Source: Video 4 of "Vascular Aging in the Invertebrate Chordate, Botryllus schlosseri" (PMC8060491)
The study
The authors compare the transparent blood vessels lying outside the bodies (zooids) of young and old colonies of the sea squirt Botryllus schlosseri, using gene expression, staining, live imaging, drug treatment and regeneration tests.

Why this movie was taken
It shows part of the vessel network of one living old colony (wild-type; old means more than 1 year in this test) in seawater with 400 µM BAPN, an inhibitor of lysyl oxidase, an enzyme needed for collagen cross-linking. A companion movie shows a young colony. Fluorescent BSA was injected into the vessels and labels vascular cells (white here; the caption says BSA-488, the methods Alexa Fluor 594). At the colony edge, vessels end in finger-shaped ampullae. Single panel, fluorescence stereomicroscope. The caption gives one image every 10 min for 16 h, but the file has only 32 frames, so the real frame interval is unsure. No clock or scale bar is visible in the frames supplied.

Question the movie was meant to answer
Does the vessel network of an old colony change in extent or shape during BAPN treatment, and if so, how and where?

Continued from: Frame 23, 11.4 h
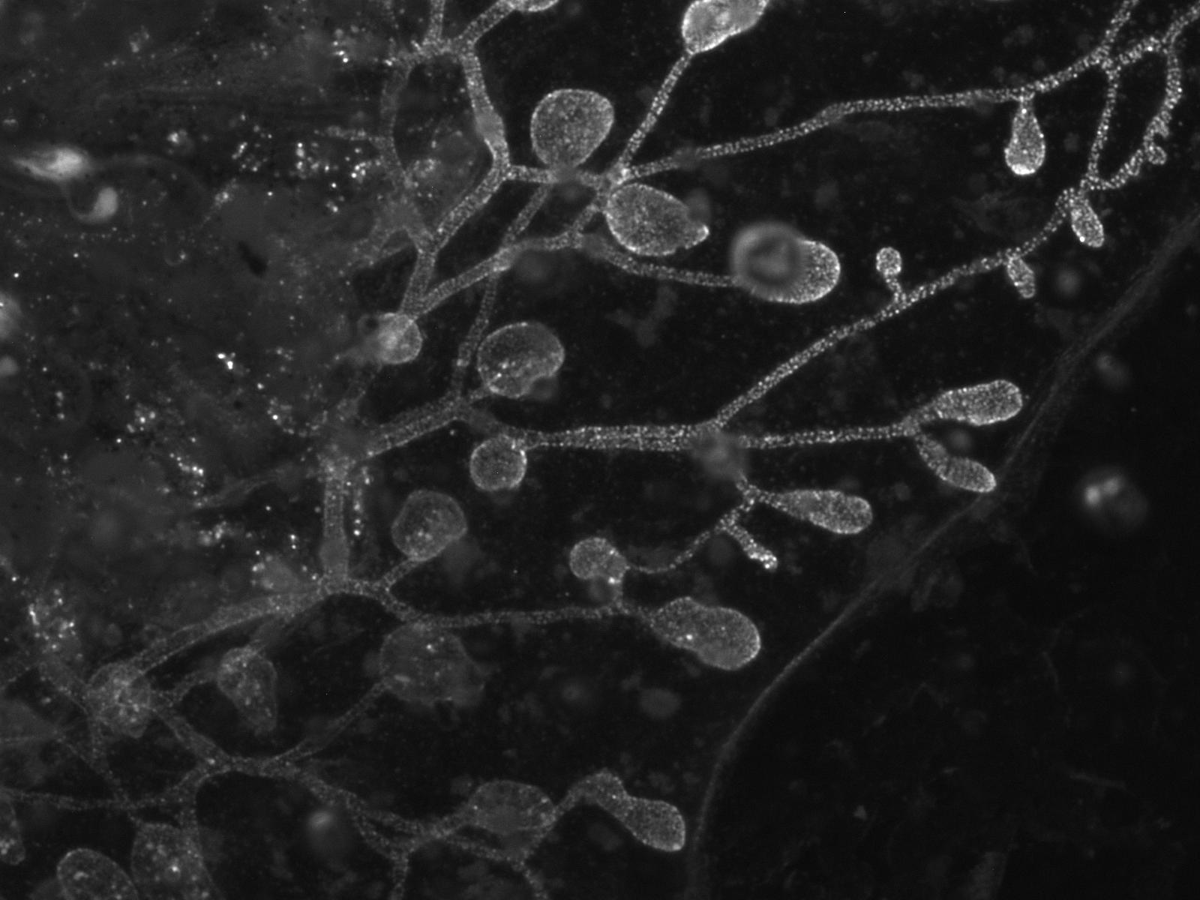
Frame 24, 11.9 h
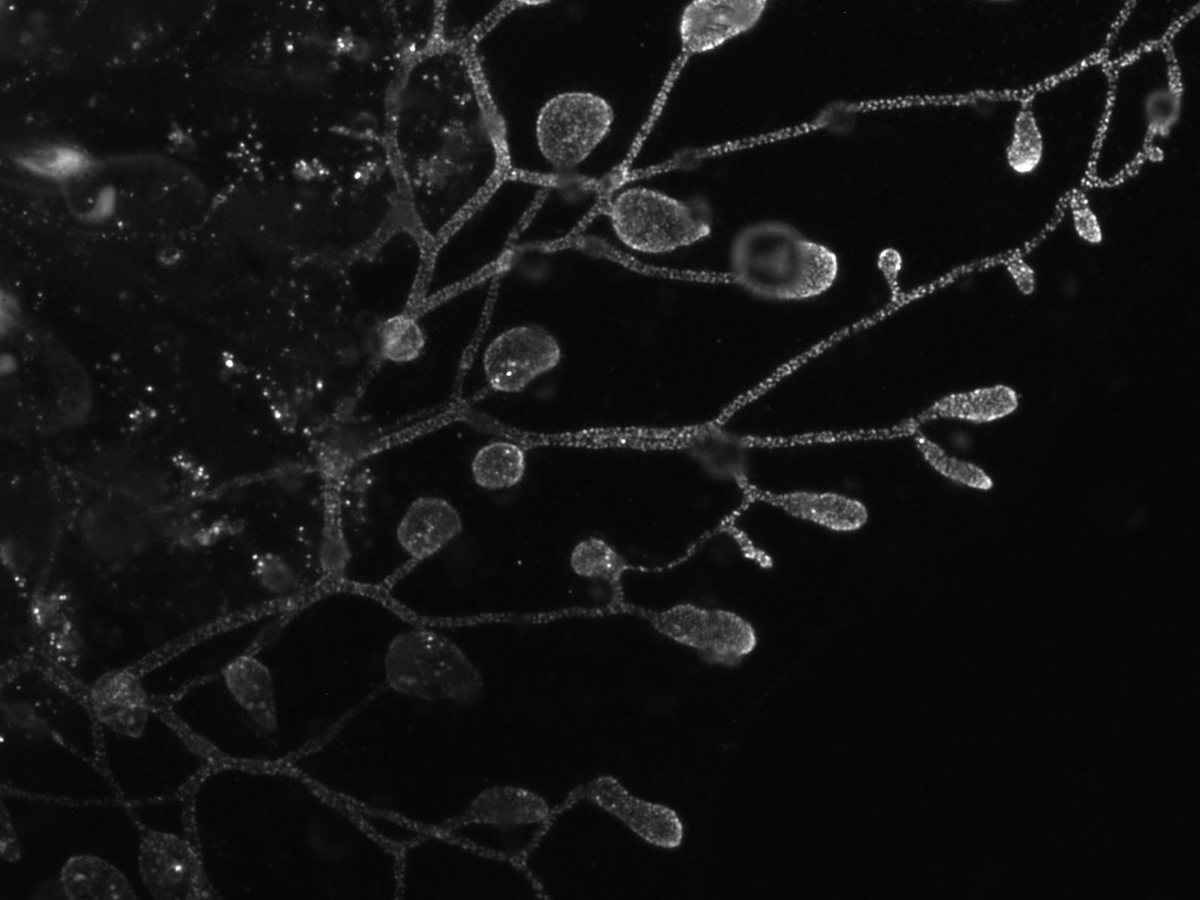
The old network keeps all its trunks and junctions while nearly all its ampullae contract together. The kidney-shaped ampulla near the zooids narrows and its indentation is smoother, a neighbouring teardrop-shaped one slims, and the outer clubs and small side ends narrow. Most are clearly smaller than at 11.4 h and also below their 10.8 h size, by about a tenth to a quarter for those measured, so the drop is real and not only a return to normal light. Contraction or lower blood filling would explain this, and the change is within the range from which these ampullae have recovered before. The side knob remains small on an intact stalk and the beaded rod stays short, so neither shows renewed growth or complete loss.

The background glow and tunic margin fade together, while BSA dots remain in the vessel walls. This supports a temporary lighting change at 11.4 h over leakage. A blurred body covers part of the far-margin side vessel, so its state there is uncertain. The cross-vessel next to it is visible and still straight, now nearly 30% shorter than at the start. Near 12 h, BAPN has still not dismantled this network, but it is drawing together at this edge.

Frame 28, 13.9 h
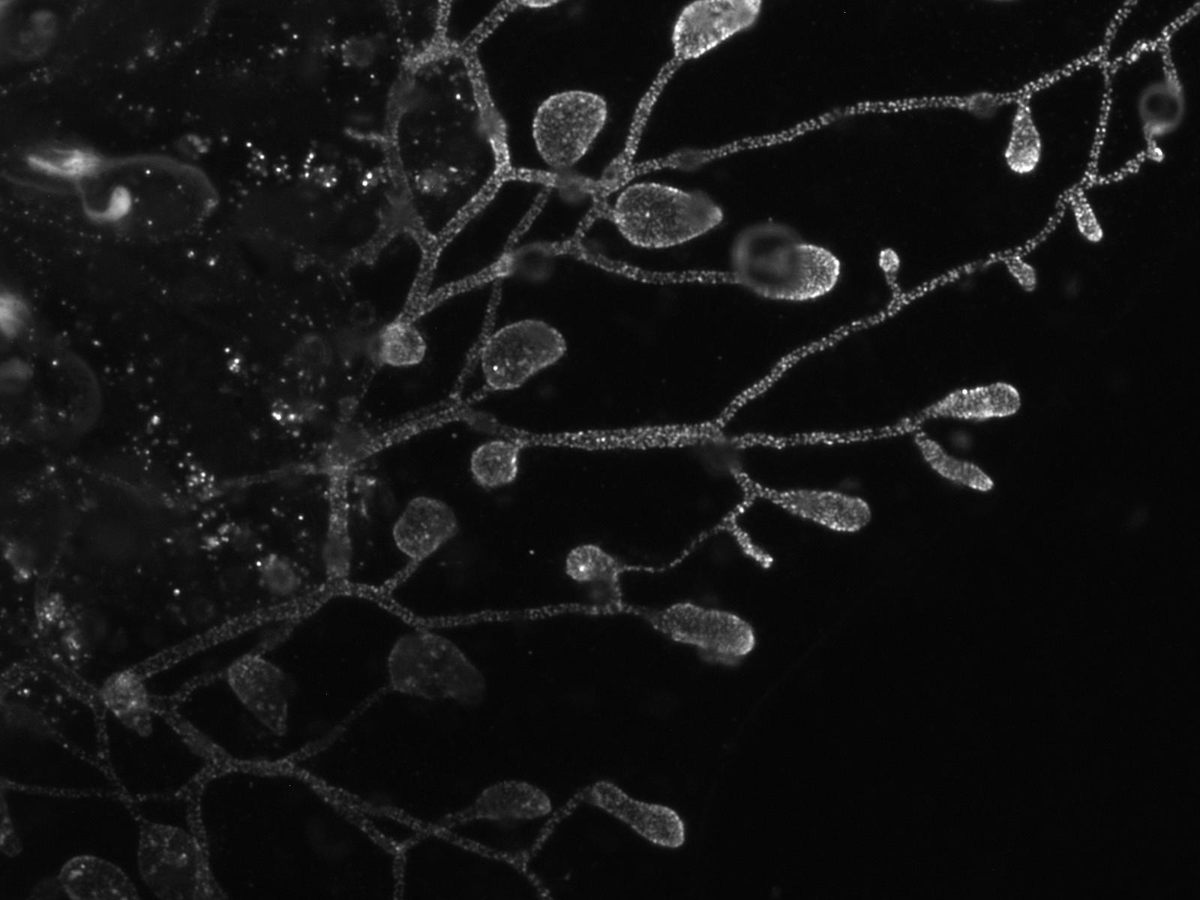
The old network still keeps every trunk and junction I can follow. Its outer ampullae and smallest ends contract together once more at 13.4 h and partly refill by 13.9 h, while some rounded ampullae nearer the zooids fill instead. By 13.4 h the side knob, the two spindles and the beaded rod are at or near their smallest, then widen again, all still attached, so this is a deep contraction phase and not steadily deepening collapse.

The large ampulla by the branch point loses its indentation and fills into a smooth teardrop, and the kidney-shaped one nearer the zooids widens by about a third, so blood still reaches them. Blood leaving the outer ampullae may help fill these, though the frames do not show flow.

The long outer vessel looks slightly wavier, the stalk of a large ampulla is wider and curved, and two outer clubs gain scalloped outlines. Uneven wall tension, as expected if under-cross-linked collagen supports the epithelium poorly, could do this, but local contraction would look similar. The far-margin cross-vessel stops shortening in this interval, at about 30% below its first length.

The zooid's hook-shaped body and outline become clearer, probably through small shifts in position or focus.

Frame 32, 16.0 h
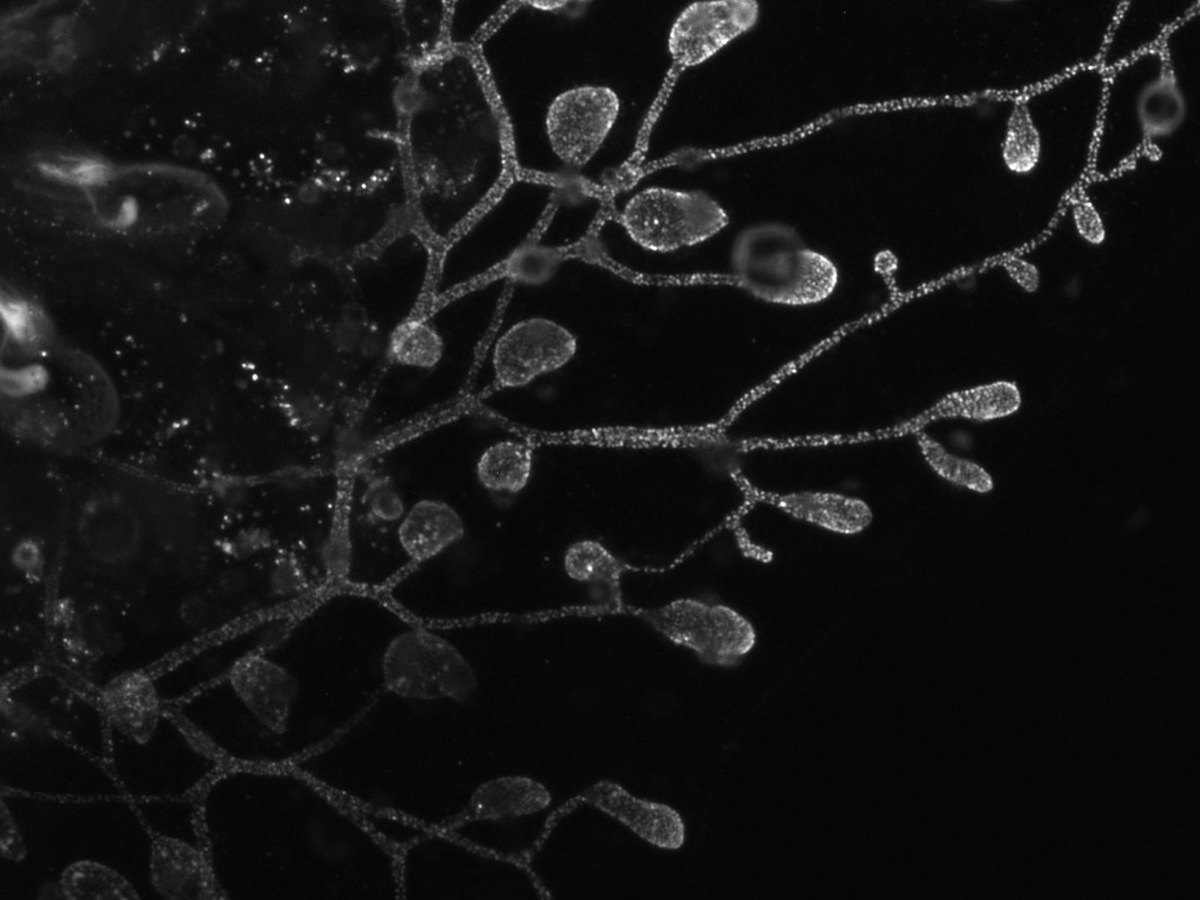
The old network finishes 16 h in BAPN with every trunk and junction I can follow still connected. Blood still distends its ampullae: those near the zooids stay full, the one at the lower zooid-side junction rounds out, and one outer club swells at its tip. The smallest ends reopen a little too. The side knob shows a small lumen on its stalk, the spindle beside it widens, and the far-margin side ampulla becomes fuller and rounder. The knob is still only about half its starting area, and the beaded rod stays short and bends at its tip.

Zooids and the upper vessels beside them continue to shift slightly toward the margin while the outer ampullae barely move. The long vessel between them becomes shorter, about 8% over the whole movie, without becoming clearly slack, so its wall has contracted or remodelled to fit. Zooid growth or relaxation, or a softer tunic, could drive the shift. The far-margin cross-vessel shortens again and ends about a third shorter than it began.

Both zooids now show a streaked body with a curved appendage, which supports gut: probably the stomach, whose wall folds lengthwise, with the pyloric caecum arising from it (PMC4006837).

Overall, the old network keeps its connections and changes mainly at its tips and outer edge. Older, already cross-linked collagen may protect it, but without an untreated control even these changes cannot be assigned to BAPN.

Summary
An old *Botryllus* colony circulates blood through single-layered epithelial vessels in its tunic. The vessels end in contractile ampullae and, from other work, their walls depend on cross-linked collagen. At 0 h the network was extended and the ampullae were mostly broad. Ampullae of all sizes then filled and emptied largely in step, full at 4.1 and 11.4 h and contracted at 8.3 and 13.4 h, on top of an early net loss. Blood therefore kept entering, but the larger ampullae ended at 16 h with typically about three quarters of their starting area. BSA signal rose about 2.5-fold, in trunks that kept their width as well as in shrinking ampullae, so crowding of wall cells cannot be the whole cause; continued uptake, focus or illumination probably adds to it.

Small ends changed most, to about half their starting area. The beaded terminal was a short rod by 8.3 h and stayed short. A side knob collapsed at 8.3 h, reopened at 9.8 h, closed again at 13.4 h and had a small lumen at 16 h. The trunks I could follow stayed connected. At the far margin, a cross-vessel between the two outermost vessels shortened steadily by about a third.

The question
The movie answers this partly. The old network keeps its connections through 16 h of BAPN: the 0 h and 16 h frames share the same main trunks and junctions. Shape changes mainly at the periphery, through early net shrinkage of ampullae (0 to 6.2 h), lasting shortening of the beaded end (by 8.3 h) and retraction of the far-margin cross-vessel (about 30% by 12 h, 35% by 16 h). A long vessel toward the zooids shortens by about 8%.

The companion young colony looks very different under the same drug: its marginal ampullae withdraw toward the zooids by more than an ampulla length, and stalks shorten or bend. This fits stronger regression in young vessels, but it is one colony and one field per age. No untreated colony was filmed this way, so neither movie shows that BAPN caused the change. Sparse sampling of pulsing ampullae, one focal plane and the uncertain frame interval also limit rates and volumes.

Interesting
Ampullae across the field fill and empty together, small ends included. Other work found colony-wide synchronous pulsing about every 90 s as zooids near takeover (PMC9720745), so widely spaced frames may catch different phases of such a rhythm. I am confident of the shared changes, not of the rhythm. Imaging every few seconds, with and without BAPN, would test it.

The far-margin cross-vessel shortens while staying straight and equally wide, and does not recover when ampullae refill. Active retraction of the wall is likely, but a contracting tunic there is possible. The shortening is clear; its cause is a guess. Tunic landmarks, cutting single vessels with a laser to measure recoil, and untreated controls would separate these.

Broad bright masses appear in two zooids together at 9.8 h and are gone by 10.3 h. Coordinated body contraction or gut movement is possible. I am confident of the shared timing, less of the tissue. Brightfield imaging every few seconds, with a gut label and nerve or muscle blockers, could identify it.

